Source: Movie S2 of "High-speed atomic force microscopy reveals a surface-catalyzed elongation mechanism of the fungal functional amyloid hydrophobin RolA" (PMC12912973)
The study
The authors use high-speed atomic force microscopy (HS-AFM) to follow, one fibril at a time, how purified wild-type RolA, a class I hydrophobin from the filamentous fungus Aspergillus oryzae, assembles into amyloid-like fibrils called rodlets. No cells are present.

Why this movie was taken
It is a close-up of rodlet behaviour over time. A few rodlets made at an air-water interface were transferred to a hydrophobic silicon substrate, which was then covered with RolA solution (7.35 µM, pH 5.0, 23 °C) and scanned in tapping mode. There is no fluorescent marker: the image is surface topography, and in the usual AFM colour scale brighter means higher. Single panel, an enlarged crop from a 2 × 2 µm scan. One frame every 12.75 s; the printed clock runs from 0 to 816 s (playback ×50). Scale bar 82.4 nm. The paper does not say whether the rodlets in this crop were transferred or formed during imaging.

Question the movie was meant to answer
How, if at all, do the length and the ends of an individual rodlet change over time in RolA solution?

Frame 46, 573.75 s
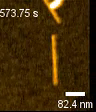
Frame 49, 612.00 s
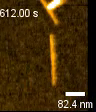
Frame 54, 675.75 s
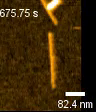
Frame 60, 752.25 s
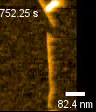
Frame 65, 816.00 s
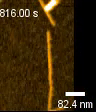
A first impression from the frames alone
Growth restarts along a new axis, leaving a lasting bend close to the stall site. After nearly five minutes of stall the far end resumes and the new segment runs about 10 degrees off the old axis. The bend is still sharp in the clean final scans, so it is not only blur. Inference: a misaligned subunit that caused the stall may have become the template for a new direction, which would make bends a structural record of past pauses.

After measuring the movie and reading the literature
Bent rodlet is probably two rodlets meeting
In one fibre (1 of 1 seen), a stall followed by a bent restart later opened into a fork in the longer recording, so the 'bend' is probably where a second fibre began at the stalled tip, although a truly bent fibre that later gained a branch is not excluded.

This is one event on one rodlet, and the test that would settle it, resolving each strand end at the junction, cannot be run at 8 nm line spacing.

Rodlets are amyloid-like fibres that grow in bursts separated by pauses. The first reader saw one stall for nearly five minutes, restart about 10 degrees off axis and keep a bend, and suggested that a misaligned subunit caused the stall and templated the new direction.

The observation holds. In Movie S1, the full field of the same recording, the far end does not advance from frame 31 to 53 (about 281 s), then adds about 77 nm in 76 s. The kink lies within about one scan line of the stall. It measures 9-11 degrees in clean frames 62-65 and 15.5 +/- 4.6 degrees over frames 62-114; 4 of 4 other positions are within 2.5 degrees of zero, including 2 of 2 earlier pause sites. A pause alone need not leave a bend.

The interpretation is undercut by what follows after S2 ends. At about 1466 s a free tip grows up and right out of the bend; about a minute later, extra material advances down the lower segment. The bend becomes a fork.

Strand order favours two rodlets. The lower segment widens only on its left (-1.3 px; right edge unchanged; three thresholds), while the tine leaves on the right. A single new rodlet would have to cross the old one, and the junction shows no stacked height (211-225, against 215 for a single rodlet). A dip at the junction in frame 55 exceeds all 377 null dips, and a shallower one persists in averages well before the fork. So the stalled end probably did not restart at 676 s: a second rodlet started at its tip.

Against this, the two fronts start within about five frames at one point, the tine is not collinear with the lower segment, the dip is missing in frame 57 and indistinct in 62-67, and the lower segment's dimming is a weak marker. I give two rodlets about 70% and a truly bent rodlet with later nucleation about 25%. Tip nucleation and mutual blocking are untested; dwells of up to about 1000 s occur elsewhere in the paper.

The paper plots this rodlet's pause and restart (Fig. 1F, G) but not the bend or fork. If I am right, its last 'fast end' step belongs to a second rodlet. The nearest known case is live branching in huntingtin: a new case of a known kind.

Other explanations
1. One truly bent rodlet, with a separate rodlet nucleating at the bend about 13 min later (about 25%). For: near-simultaneous fronts from one point; growth defects are proposed nucleation sites in amyloid-beta. Against: the new strand is right of the old one above the bend and left of it below, so it must cross, and no stacked height is seen. A structural defect at the bend could also give the persistent dip, so the dip alone does not exclude this rival.

2. The first reader's version: a misaligned subunit caused the stall and templated a new axis in the SAME rodlet (a subset of rival 1). Against: 2 of 2 earlier pauses left no comparable bend. Not excluded: a tip defect that started a separate second rodlet.

3. Imaging artefact or tip doubling (about 2%). Against: kink fixed for about 50 frames and in clean scans; upper width unchanged while the lower widens; the fork is local.

4. Mechanical bending by the horizontal rodlet below (about 2%). Against: the kink fits from frame 57, when the end is at 93 px and the other rodlet about 105 px.

5. Splitting of an existing rodlet (about 1%). Against: signal is added below the bend and the upper rodlet is not thinned.

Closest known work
Nearest: PMC12203585 (opened, passages). HS-AFM of huntingtin exon 1: new fibrils nucleate on a fibril's side, grow along it and peel off as branches; growth is stop-and-go. Same: a second fibril forming a branch, seen live. Differs: side surface, not a stalled tip; another protein.

What is left as new: one hydrophobin rodlet in which an apparent stall, restart and bend later opened into a fork, so that one kymograph may mix two rodlets.

PMC12912973 (source; opened): same rodlet, pause and restart; rodlets growing along rodlets; no bend or fork described.

PMC10100569 (opened, passages): prion fibrils; stalls attributed to wrongly bound monomers at ends; rare type switching. No change of axis in the passages read.

PMC12923811 (opened, passages): growth defects from misbound monomers drive secondary nucleation in amyloid-beta; mentions dislocations and branching. Kinetics and inhibitor counts, not one fibril followed live.

PMC10288637 (abstract opening only): secondary nucleation along amyloid-beta 42 fibrils.

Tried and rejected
Not runnable: resolving the strand ends at the junction (8 nm scan lines); calibrated height (display colours only). Not done: scoring all pauses in S1 for bends or forks, so no rate and no general claim.

Went against or did not help the two-rodlet reading: tine not collinear with the lower segment; tine brightness not a strand fingerprint (225 +/- 12 against 218 +/- 4 for the main rodlet); no dip in frame 57 and none distinct in 62-67; dimming starts above the junction and another rodlet also varies along its length; very long dwells are not unique to this event.

The averaged dip was looked for after the fork was known, so it is supporting evidence only.

Discarded: first trace script and first aligned crop, redone in checks. Frame 96 excluded (junction off scan). Upper-end traces after frame 124 and lower-end traces beyond about 103 px ran onto neighbouring rodlets. The roughly 12 nm step in Fig. 1G near 590 s was not resolved in my coordinates.

